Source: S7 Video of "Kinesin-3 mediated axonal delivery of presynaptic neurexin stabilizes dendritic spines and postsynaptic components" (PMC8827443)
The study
The authors use fluorescence microscopy and live imaging in the nematode C. elegans to study how synapses from cholinergic motor neurons onto dendritic spines of GABAergic DD motor neurons form and are maintained, and how the presynaptic adhesion protein neurexin (NRX-1) is transported in axons.

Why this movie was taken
It is one of a pair of trafficking recordings, one of SNB-1::GFP and one of NRX-1::GFP, made so that the transport of the two can be compared. This one shows SNB-1::GFP (synaptobrevin, a synaptic vesicle marker) expressed in cholinergic neurons from the unc-129 promoter, in a commissure of a young adult; no mutation is stated. The worm was immobilised with muscimol on an agarose pad and filmed on a spinning disk confocal (63x objective), 100 ms exposure for 30 s; display is 25 frames per second. Single panel, shown in inverted grey, so darker means more GFP signal. The label CB marks the cell body. No scale bar or clock is printed.

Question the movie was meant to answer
Does SNB-1::GFP signal move along the commissure, and if so in which directions, how fast and how often?

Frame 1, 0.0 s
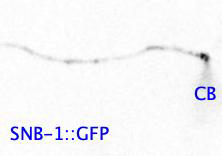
A single cholinergic motor neuron has sent its axon out as a commissure, the bridge that carries it from a ventral cell body toward the dorsal nerve cord. The unc-129 promoter is known to drive expression mainly in DA and DB neurons, which make their output synapses dorsally, so the commissure is mostly a transport route. Synaptobrevin is an integral membrane protein made in the cell body and must travel on membrane carriers. In worm axons, the kinesin-3 UNC-104 is known to haul synaptic vesicle precursors outward along microtubules whose plus ends point away from the soma, while dynein brings cargo back. The recording asks how often SNB-1::GFP carriers travel each way, and how fast, for comparison with NRX-1.

At this moment SNB-1::GFP is spread unevenly along the axon. The densest pool sits at the bend beside the cell body, probably Golgi-derived or newly loaded cargo, above a fainter haze around the soma. Farther out, an elongated patch and two smaller concentrations stand out from a weak continuous signal, which probably combines axonal membrane SNB-1 and carriers too small or dim to resolve. Any concentration could be a moving carrier, a paused one or a stable cluster; one frame cannot show which, nor any direction.

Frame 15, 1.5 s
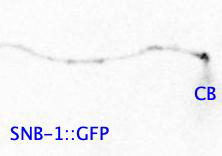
SNB-1::GFP cargo is probably already moving back toward the cell body in the middle of the commissure. A faint punctum appears on the soma side of the more distal of the two small concentrations, advances through the gap between them over about a second, and reaches the more proximal one. That concentration then looks stronger and, by now, stretches toward the soma, as expected if the carrier is passing through or joining it. Dynein is the likely motor, since it walks toward the soma-facing minus ends. The punctum is dim, so a chance succession of weak carriers remains possible, and without a scale its speed cannot be given in micrometres per second.

The distal concentration persists, and the elongated patch and dense pool beside the soma stay in place, behaving more like paused or clustered cargo than one travelling carrier. Small fluctuations between patch and pool cannot be linked into a track, so outward export is not yet evident.

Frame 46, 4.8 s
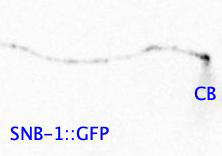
SNB-1::GFP cargo now makes a longer run toward the cell body. The carrier that reached the more proximal mid-commissure concentration does not stop there: it comes out on the soma side and crosses the sparse stretch at a fairly even pace in about two seconds. It then pauses for about half a second just short of the elongated patch and edges into the patch's distal end by 4.8 s. This is one continuous track from near the more distal concentration, so a chance succession of weak carriers is now unlikely. Its steady, one-way progress fits motor-driven transport, probably by dynein, better than diffusion. The carrier could be returning recycled vesicle protein or cargo bound for degradation; SNB-1 alone cannot distinguish these.

The proximal concentration stays weaker once the carrier has gone, and a small punctum remains on its soma side, so carriers probably pause or bunch there. In the distal commissure, a new punctum enters from the far visible end at about 4.1 s, runs toward the soma and stops by about 4.7 s: a second returning carrier. The pool beside the soma changes shape, but no carrier can be tracked outward from it.

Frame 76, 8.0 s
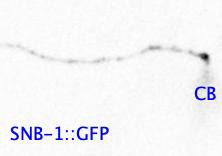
The neuron is now visibly exporting SNB-1::GFP, so traffic is bidirectional. From about 5.9 s, the pool beside the soma extends and resolves into puncta on its axonal side. The leading punctum moves outward, passes a faint spot that stays put, and by 8.0 s reaches the elongated patch. On the way, at about 7.5 s, it meets a weaker carrier that leaves the patch's soma side at about 6.7 s and moves slowly toward the soma. Another punctum lies just outside the pool by the end, perhaps the next departure.

A second carrier leaves the patch's distal edge from about 5.5 s, travels outward and stops by about 7.7 s roughly midway across the sparse stretch. It starts where the earlier returning carrier arrived, so it may be that carrier reversed. Both outward runs fit kinesin-3 UNC-104 carrying vesicle precursors toward dorsal synapses, although the motor is not seen.

In the distal commissure, the paused returning punctum edges back outward from 5.0 s, and by 5.5 s two puncta part from it. One leaves at the far visible end; the other runs toward the soma until about 6.7 s and then stops. The cargo may have split, or two carriers may have met there.

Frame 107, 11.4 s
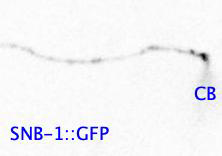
The neuron keeps SNB-1::GFP traffic going in both directions, and one carrier reverses. The punctum that had stopped in the sparse stretch turns back toward the soma from 8.0 s, slows until 9.7 s, still short of the patch, then turns outward and runs at an even pace to the proximal mid-commissure concentration by about 11.1 s. The track is continuous through the turn, so a reversal fits better than two dim carriers crossing, and fits cargo that carries both kinesin-3 and dynein. As it arrives, the concentration becomes more compact and stronger and the sparse stretch nearly empties.

The export punctum that reached the patch crosses it and stops at its distal edge by about 8.8 s, where it stays paused until about 11.3 s. The punctum just outside the pool probably departs at about 9.0 s as a dim carrier that reaches the patch's soma side by 10.4 s. Beside the soma, the pool stretches into the axon from 9.6 s, forms a dense lobe by 10.8 s, and has a strong, separate punctum outside it at 11.4 s, so another export packet is probably loading. The patch persists.

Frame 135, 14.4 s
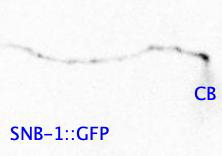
The neuron's visible SNB-1::GFP traffic is now mainly outward, and the packet beside the soma departs. That punctum stays close to the pool for about two seconds, edging back toward it and strengthening by 12.3 s, then starts outward at about 13.7 s and covers roughly half the distance to the patch by 14.4 s. The wait followed by a fast run suggests a carrier that was tethered or held between opposing motors until UNC-104 took over. It passes a faint spot already there, so some of the signal may be that spot's.

Farther out, the carrier that had reversed does not stop at the proximal mid-commissure concentration. It runs on through the gap, passes the more distal concentration by about 12.7 s and continues into the distal commissure, strengthening and slowing by 14.0 s. The export punctum paused at the patch's distal edge leaves after 11.4 s, crosses the sparse stretch and reaches the proximal concentration by about 13.6 s, just before it sharpens at 13.8 s. It was therefore only paused.

Return traffic is faint: a dim carrier probably comes in from the far visible end from about 11.1 s and moves toward the soma until it meets the outgoing carrier near 14.0 s.

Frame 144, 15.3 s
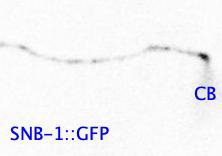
SNB-1::GFP export continues along the whole visible axon. The packet that left the pool beside the soma moves on as a compact punctum and reaches the soma side of the elongated patch by 15.3 s. The faint spot it met stays behind weakly, so the packet passed it. The pool remains dense, so this departure used only a small part of its cargo.

At mid-commissure, a punctum leaves the proximal concentration at about 14.4 s and runs outward most of the way to the more distal one by 15.3 s, while signal stays at the site it left. It is probably the carrier that had just arrived there, resuming after a short stop. In the distal commissure, the outgoing carrier that had slowed creeps at first, then speeds up after about 14.8 s and covers roughly one and a half times the distance of the near-soma carrier over the same interval. Such stop-and-go runs fit UNC-104 motors engaging, stalling and re-engaging.

A faint signal probably moves slowly toward the soma behind it, and another strengthens at the far visible end by 15.3 s, though its direction is not yet clear.

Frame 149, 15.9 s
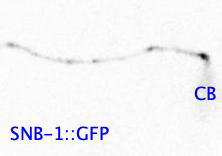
The neuron carries its export packet straight through the elongated patch, while cargo from opposite directions converges in the distal commissure. The packet from the soma-side pool advances outward at a fairly even pace and reaches the patch's distal edge by 15.9 s, leaving only weak signal behind it. The patch therefore does not force every carrier to stop, as expected if UNC-104 stays engaged, although the packet may have picked up or merged with cargo there.

At the far visible end, the ambiguous signal shifts toward the soma from 15.3 to 15.5 s, so it was probably incoming cargo, moved by dynein. The outgoing carrier approaches it, and by 15.6 s the two blend into one stretch, which sharpens into a stronger punctum by 15.8 s and barely moves afterwards. They could be passing, pausing together or briefly associating; overlap alone does not show fusion.

At mid-commissure, the carrier that left the proximal concentration reaches the more distal one, which looks more compact and stronger as it arrives. The proximal concentration stays in place.

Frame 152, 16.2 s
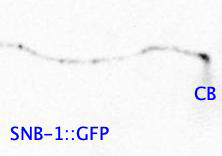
The neuron's two converging carriers in the distal commissure now part in opposite directions. By 16.0 s the blended punctum has split: the stronger part jumps toward the soma, then slows and sharpens by 16.2 s, while a weak part moves outward to the far visible end. Dynein probably carries the first and UNC-104 the second. They may have passed on separate microtubule tracks, but the outgoing carrier was the stronger before the overlap and the soma-bound one is the stronger after it. Reversal of both, or cargo exchange, is therefore also possible; signal fades near the edge of the field, so the comparison is weak.

At mid-commissure, the outgoing carrier emerges from the more distal concentration: the signal there stretches at 16.0 s and a compact punctum stands clear on its outer side by 16.1 s, still moving outward. It ran in from the proximal concentration, so it passes through this site rather than being released from it.

The export packet moves on beyond the patch's distal edge, weaker than before, but still one carrier as far as can be resolved.

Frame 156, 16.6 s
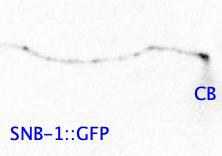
The neuron is moving three SNB-1::GFP carriers at once, two outward and one back toward the soma. The outgoing punctum that came through the more distal mid-commissure concentration runs on throughout the interval and leaves that site weaker. Coming the other way, the strong punctum in the distal commissure creeps toward the soma in small, uneven steps and covers well under half that distance. The two are closing on each other. Uneven progress could mean that dynein is weakly engaged or opposed by kinesin on the same cargo, though neither motor is seen.

Nearer the soma, the export packet clears the distal edge of the elongated patch as a compact punctum and moves outward, quickly at first and then slowly. The patch, the proximal mid-commissure concentration and a faint spot between them persist, consistent with paused cargo sharing the axon with moving carriers.

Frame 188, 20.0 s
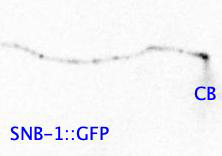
The neuron moves SNB-1::GFP carriers past each other in the distal commissure again, and both stay distinct afterwards. The outgoing punctum runs quickly into the incoming one by 17.1 s, giving one strong, thickened spot. Two puncta emerge by 17.8 s: the weaker continues outward until about 18.2 s, then stalls near the far visible end, while the stronger keeps moving toward the soma. Each direction keeps its own brightness through the encounter, the soma-bound carrier about twice as bright as the outgoing one before and after, which favours passing on separate microtubule tracks. The strong carrier moves in creeps and one quick step near 18.8 s, then edges slightly back by 20.0 s. Opposing motors could do this; in other worm motor neurons, most pauses of vesicle precursors occur at microtubule ends (PMC7873188).

Nearer the soma, the export packet pauses beyond the elongated patch until about 18.8 s, runs outward, halts again for about half a second and resumes by 20.0 s, as expected if UNC-104 re-engages. A weak punctum lingers between pool and patch and is compact by 20.0 s, but has not clearly departed. The pool, patch and both mid-commissure concentrations persist.

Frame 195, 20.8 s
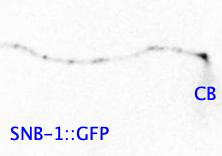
The neuron's probable export packet reaches the proximal mid-commissure concentration, while the strong carrier in the distal commissure resumes its return toward the soma. The packet runs outward, dims and stretches by 20.2 s, and slows as it closes the gap. By 20.8 s it abuts the concentration as one elongated signal. The concentration has not moved, so the cargo already there is probably paused, and the packet may be slowed by crowding or about to pass on another track. Contact at this resolution does not show fusion.

The strong carrier advances toward the soma in small, fairly even steps, covering roughly a third of the packet's distance. Its slight backward shift was therefore brief, which fits dynein prevailing again, though slowly.

The more distal mid-commissure concentration tightens into a compact punctum, perhaps as carriers bunch, with only a small outward shift. The outgoing carrier near the far visible end stays stalled, and the weak punctum between pool and patch blurs without clearly departing.

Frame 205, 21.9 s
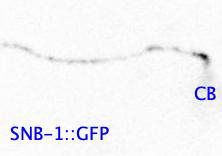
The neuron's export packet passes through the proximal mid-commissure site and heads farther out. Packet and local cargo tighten into one compact, strong punctum by 21.3 s. From 21.5 s they part: one carrier moves outward into the gap toward the more distal concentration and is well clear by 21.9 s, while weaker signal stays at the site. The meeting was therefore probably a temporary overlap of separate carriers, with UNC-104 taking one on. Because the outgoing carrier continues the packet's path at a similar pace, it is probably the packet, although identity cannot be held through the overlap.

The strong carrier in the distal commissure pauses until about 21.3 s, then runs steadily toward the soma. Such pausing fits intermittent dynein engagement, or a switch between tracks. A fainter carrier probably moves toward the soma across the sparse stretch and reaches the patch by 21.9 s. The more distal mid-commissure concentration loosens again without moving, so its tightening was transient.

The pool beside the soma extends a lobe into the axon by 21.9 s, perhaps loading another packet, but nothing has separated. The weak punctum between pool and patch sharpens at 21.0 s, then begins to move outward.

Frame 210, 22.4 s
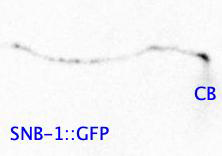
The neuron is now returning SNB-1::GFP on at least two carriers at once. In the distal commissure the strong carrier keeps up a fairly even run toward the soma, though it dims by 22.4 s. A weak spot lies behind it, but a faint spot also rests there, so a following carrier is uncertain. At the far visible end, a carrier that entered the field from about 21.5 s runs toward the soma and by 22.2 s meets the cargo stalled there, giving one strong punctum that shifts slightly toward the soma. Dynein probably moves both returning carriers.

From mid-commissure, the outgoing carrier that came through the proximal concentration keeps running outward as a compact punctum, covering somewhat less distance than the strong carrier, so the two are closing on each other. It is probably the export packet. The concentration itself stays put.

The pool's lobe draws back without releasing a packet, so the suggested loading did not lead to export. The weak punctum between pool and patch, however, keeps moving outward toward the patch.

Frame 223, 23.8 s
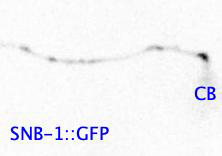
The neuron sends an outgoing SNB-1::GFP carrier past one returning carrier and into the path of another, so cargo moving in opposite directions keeps sharing this thin axon. The outgoing punctum from mid-commissure meets the leading returning carrier at 22.8 s, as one strong spot. By 23.1 s two puncta have parted, and they continue in opposite directions. Passing on separate microtubule tracks fits, though the two are similar in brightness, so paired reversals remain possible.

The strong punctum near the far visible end resolves into two soma-bound carriers by 22.7 s. The weaker one runs steadily toward the soma, farther than either of the others, and by 23.8 s it and the outgoing carrier coincide in one strong spot, whose outcome is not yet visible. This sustained run fits well-engaged dynein. The stronger one creeps only about a quarter as far, sharpens by 23.6 s and stops; it may be the cargo that had stalled there.

The weak punctum from between pool and patch probably reaches the patch's soma side by about 23.0 s, and that end of the patch is stronger at 23.6 s. The proximal concentration and pool persist, with no clear new packet from the pool.

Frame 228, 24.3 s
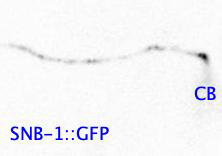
The neuron's converging SNB-1::GFP carriers separate again in the distal commissure. Their shared spot stays nearly put until 23.9 s, then a weak punctum appears on its soma side at 24.0 s and moves a short way toward the soma. The stronger part runs outward, fastest from 24.0 to 24.2 s, then slows. The incoming carrier was weak and the outgoing one at least twice as bright before they met, and the same holds afterwards. Passing on separate tracks, with UNC-104 and dynein pulling opposite ways, therefore fits best, although brief contact cannot be excluded.

The leading returning carrier moves steadily on toward the soma and, by 24.3 s, nearly touches the proximal mid-commissure concentration. That concentration barely moves, so incoming cargo is again bunching at a pause site.

The punctum resting near the far visible end stays in place, then blurs by 24.3 s. The patch persists, and the pool beside the soma releases no distinct packet.

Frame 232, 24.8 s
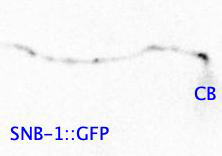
The neuron delivers a returning SNB-1::GFP carrier into the cargo held at the proximal mid-commissure site while an outgoing carrier heads on toward the dorsal side. The leading returning carrier closes the last small gap, and by 24.5 s it and the concentration form one compact, strong punctum, which then shifts slightly toward the soma. Dynein may be starting to draw the joined cargo on, but it has not yet left. The export packet crossed this site outward with little delay, so the site may hold some carriers and not others; contact still does not show fusion.

The strong outgoing carrier covers a modest distance in small, fairly even steps, as expected with UNC-104 engaged. Ahead of it, cargo near the far visible end sharpens at 24.5 s somewhat farther out than the resting punctum had been, so that punctum has probably begun to move outward or a new carrier has arrived. It then spreads and blurs.

The weak soma-bound punctum probably reaches the more distal concentration by about 24.8 s and can no longer be separated from it. A faint spot on its distal side stays put, and the pool releases nothing distinct.

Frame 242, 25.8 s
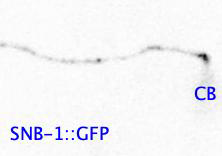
The neuron sends its strong outgoing SNB-1::GFP carrier on to the far visible end while weaker cargo moves toward the soma. The outgoing punctum overlaps the cargo resting ahead of it by 25.0 to 25.1 s as one strong spot. It then parts and runs outward, fastest between 25.1 and 25.3 s, dimming as it reaches the edge of the field; a weaker punctum moves outward just ahead of it. A weaker, elongated signal is left on its soma side from 25.3 s, and part of it creeps toward the soma, much more slowly than the outgoing carrier. UNC-104 and dynein could be pulling separate carriers opposite ways, but part of the resting cargo being released soma-ward, or cargo exchange, would look the same.

At mid-commissure, the weak soma-bound carrier comes out of the more distal concentration by about 25.2 s and runs toward the proximal site, almost reaching it by 25.8 s. The joined cargo there stays compact and drifts only slightly toward the soma, and no carrier has broken away. The patch stays in place, and the pool changes shape without releasing a distinct packet.

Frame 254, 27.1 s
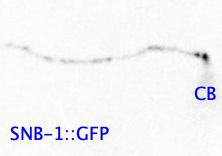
The neuron releases returning SNB-1::GFP cargo from the proximal mid-commissure site soon after another carrier arrives there. The weak soma-bound carrier reaches the site from its distal side at about 26.1 s, and the signal there is then about one and a half times what it was a second earlier. The joined punctum stays nearly put until about 26.5 s, stretches toward the soma by 26.7 s, and splits in two by 26.9 s. A compact part runs toward the soma, while weaker cargo remains near the original site. Separate carriers had therefore probably bunched here, with dynein pulling some free while the rest stayed paused. The close timing could be chance, and identities were lost in the cluster.

In the distal commissure, part of the elongated signal moves toward the soma, mostly before 26.5 s, and slows near the faint spot beyond the more distal concentration; the rest stays behind. The outgoing carrier has left the field or faded at its edge.

Beside the soma, the pool has formed a distinct packet that edges outward without departing, probably cargo loading before export.

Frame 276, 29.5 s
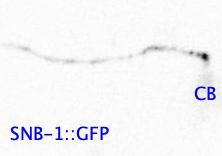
The neuron completes a return run and starts a new export. From the proximal mid-commissure site, the released cargo runs steadily toward the soma until about 28.4 s, then separates into two carriers. The weaker one runs ahead faster and enters the elongated patch by about 29.0 s; the other follows more slowly and reaches the patch's distal edge by 29.5 s. This fits bunched carriers pulled away together and then moved by separate, well-engaged dynein teams. A faint punctum parts from the slower carrier at about 29.0 s and moves outward. Weaker cargo stays at the site they left.

In the distal commissure, the slow soma-bound carrier speeds up from about 27.6 s and stops near the more distal concentration by about 28.7 s, so it had only paused.

Beside the soma, the packet hardly moves until 28.3 s, then creeps outward at less than half the returning carriers' pace. By 29.5 s it stands apart, with a weaker punctum ahead and signal remaining between it and the pool. The loaded cargo has therefore probably separated into several carriers, with UNC-104 only beginning to pull them away. The patch persists.

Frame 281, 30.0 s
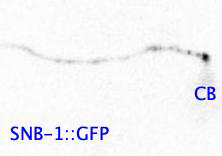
The neuron ends the recording still carrying SNB-1::GFP both ways. The two returning carriers keep moving toward the soma. The faster, ahead, runs through the elongated patch as a stronger part of it, reaches its soma side by 29.7 s and moves into the gap beyond by 30.0 s. The slower enters the patch from its distal edge over this half second and can no longer be separated from it. Dynein therefore probably stayed engaged across that cargo, so the patch lets carriers through toward the soma as it did outward. A weak punctum already lies in the gap, so the last position of the faster carrier is less certain.

Beside the soma, the export packet creeps outward in small, even steps, at roughly a quarter of the returning carriers' average pace, so UNC-104 seems only weakly engaged or opposed. The pool stays dense.

The faint punctum in the sparse stretch edges farther outward and blurs. The more distal cargo barely moves.

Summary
This cholinergic motor neuron uses its commissure as a two-way route between the cell body and, by anatomy, the dorsal cord. SNB-1::GFP carriers move in runs broken by pauses; from other work, UNC-104 probably drives export and dynein return, though neither motor is seen. A first carrier returns from mid-commissure to the patch (0.3–4.8 s), and others enter from the distal side (from 4.1 s). From 5.5 s carriers also go outward. One leaves the patch, turns back at 8.0 s, turns outward again at about 9.8 s and reaches the distal commissure by 15.4 s. Another leaves the pool at about 6.3 s, pauses beyond the patch (8.8–11.3 s) and probably goes on past both mid-commissure sites by 17 s. A bright packet waits at the pool, departs at about 13.7 s, crosses the patch, pauses (16.8–18.8 s), passes the mid-commissure site at 21.3 s and probably leaves the field at 25.8 s. Opposing carriers meet and part repeatedly (7.5, 15.7, 17.1, 22.8 and 23.8 s). Returning cargo collects at the proximal mid-commissure site by 24.5 s; after another carrier joins at 26.1 s, cargo leaves, splits in two at 28.4 s and enters the patch, while a new packet creeps from the pool. Pool, patch and mid-commissure cargo persist throughout.

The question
Partly answered. SNB-1::GFP clearly moves along the commissure in both directions. Outward runs are clearest at 9.8–15.4, 13.7–16.7 and 21.5–25.8 s; runs toward the soma at 0.3–3.4, 21.3–24.5 and 26.6–30.0 s. About a dozen runs go outward and a similar number toward the soma in 30 s, roughly a third of them faint, so traffic is frequent and neither direction clearly dominates. This is not a formal count: dim carriers are missed and identities can be lost at overlaps. Steady runs are similar in speed both ways, each covering roughly a tenth of the visible axon per second; others creep or pause. Without a scale, micrometres per second cannot be given. In the paired NRX-1 recording one long outward and one long soma-ward run stand out, so its traffic looks sparser, but one recording of each is too few to compare; kymographs from several animals are needed.

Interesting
1. The axon holds cargo at recurring sites. The patch and proximal mid-commissure site stay in place, yet some carriers stop there and others cross. In other worm motor neurons most precursor pauses occur at microtubule ends, where some carriers pause and others pass (PMC7873188); local anchors or chance crowding could also explain this. Persistence is fairly certain, the cause is not. Test: image microtubule ends with SNB-1, and bleach a site to measure exchange.

2. Carriers moving in opposite directions meet and both emerge. At 17.1 and 23.8 s each direction keeps its own brightness, so passing on separate tracks is likely. At 15.7 s the brightness swaps sides, so reversal or exchange is possible. Test: photoconvert one carrier before it meets another.

3. One carrier reverses twice in the sparse stretch. The track is continuous, so this is fairly secure; both motors on one cargo would explain it. Test: repeat with reduced dynein function and see whether reversals drop.

4. The neuron exports from the soma-side pool intermittently. One packet waits before departing at 13.7 s, a lobe retracts at about 22 s, and the last packet creeps after 28.3 s. Motor activation or cargo tethering may limit departure. The delays are fairly secure, the mechanism is a guess. Test: measure departures in partial loss-of-function *unc-104* and in mutants of its activator ARL-8.

